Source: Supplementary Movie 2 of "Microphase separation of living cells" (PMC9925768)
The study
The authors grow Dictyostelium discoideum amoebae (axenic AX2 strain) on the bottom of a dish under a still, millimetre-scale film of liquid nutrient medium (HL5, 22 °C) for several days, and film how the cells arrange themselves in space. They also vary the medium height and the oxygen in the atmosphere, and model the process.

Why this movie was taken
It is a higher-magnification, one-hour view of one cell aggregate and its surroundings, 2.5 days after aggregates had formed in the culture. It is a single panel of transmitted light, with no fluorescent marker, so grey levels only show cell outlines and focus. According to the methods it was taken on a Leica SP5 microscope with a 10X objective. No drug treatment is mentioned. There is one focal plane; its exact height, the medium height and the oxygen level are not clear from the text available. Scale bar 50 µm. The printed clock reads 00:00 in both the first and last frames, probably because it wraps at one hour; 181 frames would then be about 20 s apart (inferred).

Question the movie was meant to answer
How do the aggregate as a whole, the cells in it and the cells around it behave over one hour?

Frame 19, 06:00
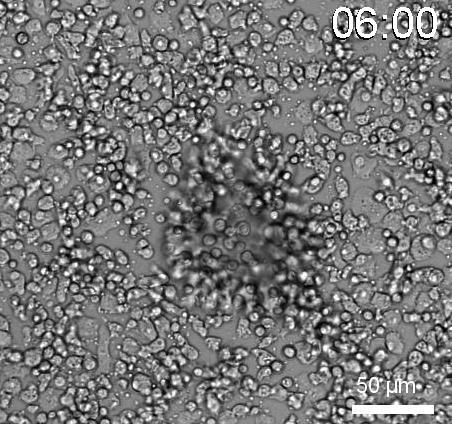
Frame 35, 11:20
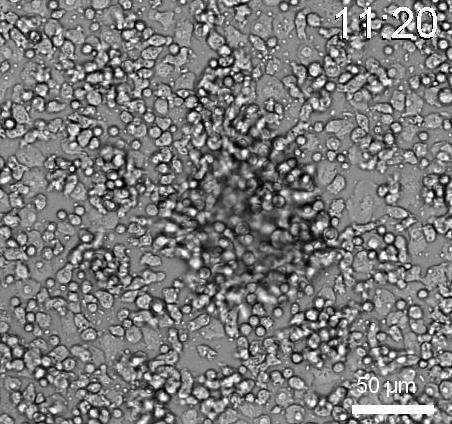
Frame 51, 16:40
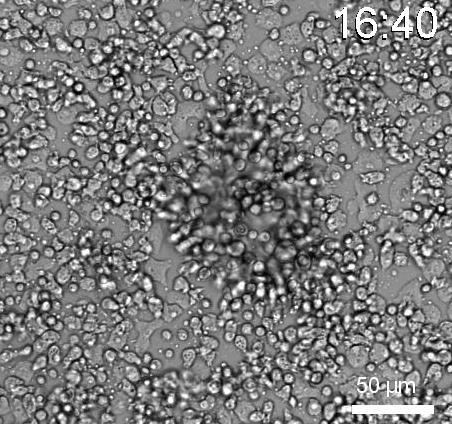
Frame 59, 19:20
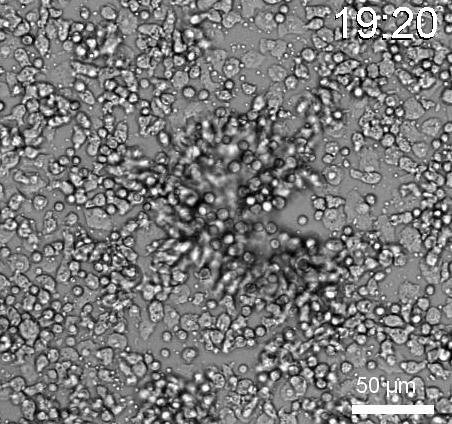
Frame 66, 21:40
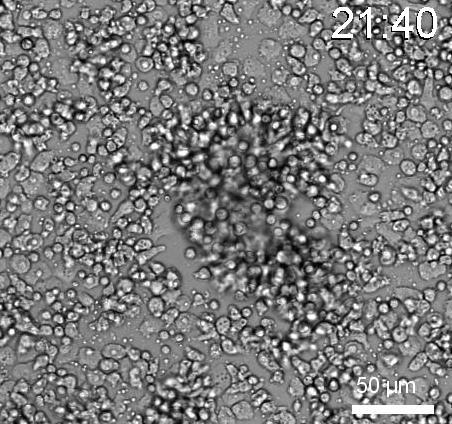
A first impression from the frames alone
A large ringed round body reappears at practically the same spot for most of the hour. Seen: a large round profile with concentric inner rings lies at one place in the close-ups around 03:20-11:20, 15:20-17:00, 20:20-29:00, 31:20, 41:00, and, as a large round profile, again at 51:20-56:40. Each sighting falls within roughly 2-3 µm, while the mound shifts, splits and heals around it. The notes treated the ringed cells of single intervals separately and concluded that settling may be temporary. If this is one object, some cells stay put far longer than a mitosis. Inference: it could be a strongly attached, multinucleate or dormant cell, a cell holding an engulfed neighbour, or a dead cell. A fixed diffraction ring from dust in the light path is the main non-biological reading. Identity is not proven, because overlying cells hide it between sightings.

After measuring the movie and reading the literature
One round cell stays put under moving mound
In this one movie, one fairly large round cell beneath a shifting clump of amoebae stays at almost the same place on the dish floor for about half an hour and probably for the whole hour, as some smaller neighbours also do for part of the hour.

What cannot be shown comes first. The spot is hidden at frames 106-118, and the body seen at 119-150 looks smaller, so one object was not tracked through the hour. Height, viability and nuclei cannot be tested in this movie, and no other opened movie resolves such a cell.

What is seen is one round, ringed body beneath one mound. By eye it can be followed from about frame 5 to 105, roughly 33 minutes, with short obscured spells. Its best-fit position lies within 4 px (2.4 µm) of the median in 20 of 22 windows; none of 400 random mound positions reached 20. It creeps about 3.5 µm in the hour while the mound's centroid ranges over 25 x 28 µm. A large body is back at the spot in the last two blocks; at a random mound position this has a chance of 0.35%. One object for the whole hour is therefore probable, not proven. Template detection rate, single-window score and fixed-template correlation do not by themselves distinguish the spot or prove identity.

It is unlikely to be dust: a bright stationary cell holds within 1 px while this body shifts by about 6 px.

It has company, with limits. Scrambled-null comparison supports real long-lived still bodies: 29 chains of 25 minutes or more, against 0-3. Only 6 of the 29 lie in the mound circle, at least 3 of the 29 look irregular, and this is the only large one among the 6. Still profiles are not consistently denser under the mound. Its diameter of about 9.5 µm exceeds that of its small still neighbours but is ordinary for an axenic amoeba (established knowledge).

The best reading is an ordinary cell of the substrate layer. The authors already describe a poorly mobile carpet under the aggregate, but as flattened cells, and call rounded ones very mobile. What is left is one timed, round exception. Slow, rounder vegetative cells at high density are known from PMC3207821, and rising substrate adhesion in ageing cultures from PMC10206496; neither is shown to be the cause here.

The exotic readings lack support. The inner rings come and go between adjacent frames, which overlying cells could cause (inference). A dead or quiescent cell remains possible. The finding is a modest case of what the paper already says.

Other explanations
These add to the 75% above except (4), which concerns identity only.
(1) Dead, dying or quiescent cell, about 15%. For: round and immobile. Against, weakly: outline and inner contrast change and it creeps. The needed test, a viability dye, cannot be run here.
(2) Cell with an engulfed neighbour, or multinucleate, about 5%. For: concentric inner outline, size 1.3-1.5 times the small round cells, and only large long-lived body in the mound circle. Against: inner rings come and go between adjacent frames; about 9.5 µm is ordinary for an axenic cell (established knowledge); no engulfment was seen. Needs membrane and nuclear markers.
(3) Dust or a fixed diffraction ring, about 2%. Against: about 6 px of creep relative to a cell that holds within 1 px; outline changes as neighbours pass. Nudging the stage cannot be done here. The remaining 3% is unassigned.
(4) Different cells at one spot: about 25% for a swap within the hour, mainly in frames 106-118. For: the hidden gap and the smaller rim at 119-150. Against: chance of a large body at such a spot is 2.2% per block.
(5) Mitotic rounding: unlikely; 33 min without a division seen, though division was judged by eye only.

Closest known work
Nearest: PMC9925768 (source, opened): same poorly mobile layer under the aggregate; it describes flattened cells and gives no residence time. What is left as new is one round body timed under the moving mound.
PMC3207821 (opened, passages): vegetative cells are very heterogeneous in migration, slower at high density and in conditioned medium, and rounder when slower; no mound above them.
PMC8378850 (opened, passages): cells left behind a moving oxygen-driven ring are alive, moving and elongated; ours is round and still.
PMC10206496 (opened, passages): substrate adhesion rises and cell-cell adhesion falls during culture growth; a possible reason for stuck cells, untested here.
PMC5735089 (opened, passages): cells in aggregates on a non-adhesive surface divide and are mostly mononucleate; different surface.
PMC3515798 (opened, passages): submerged aggregates in starvation, stalk cells and spores rare at 21% oxygen; weak relevance.
PMC7081983, PMC4184345, PMC5386361 (search abstracts only): non-aggregating cells, and death within clumps, in starvation; different context.

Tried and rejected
Ring-template detection rate: not distinctive. Single-window score: mostly below null 95%. Fixed template: decays in the second half, does not prove identity. Local correlation of 10-min medians: 0.58 at 10-min and 0.50 at 50-min lag, maximum in a small window, against a field 95th percentile of 0.37-0.38; only moderate, the bright control cell is far stronger. Block linking: track broken after block 6. Enrichment of still cells under the mound: not consistent. All 29 long chains as round cells: at least 3 are irregular. Fixed dust: rejected by relative creep. Other movies: resolution too low.

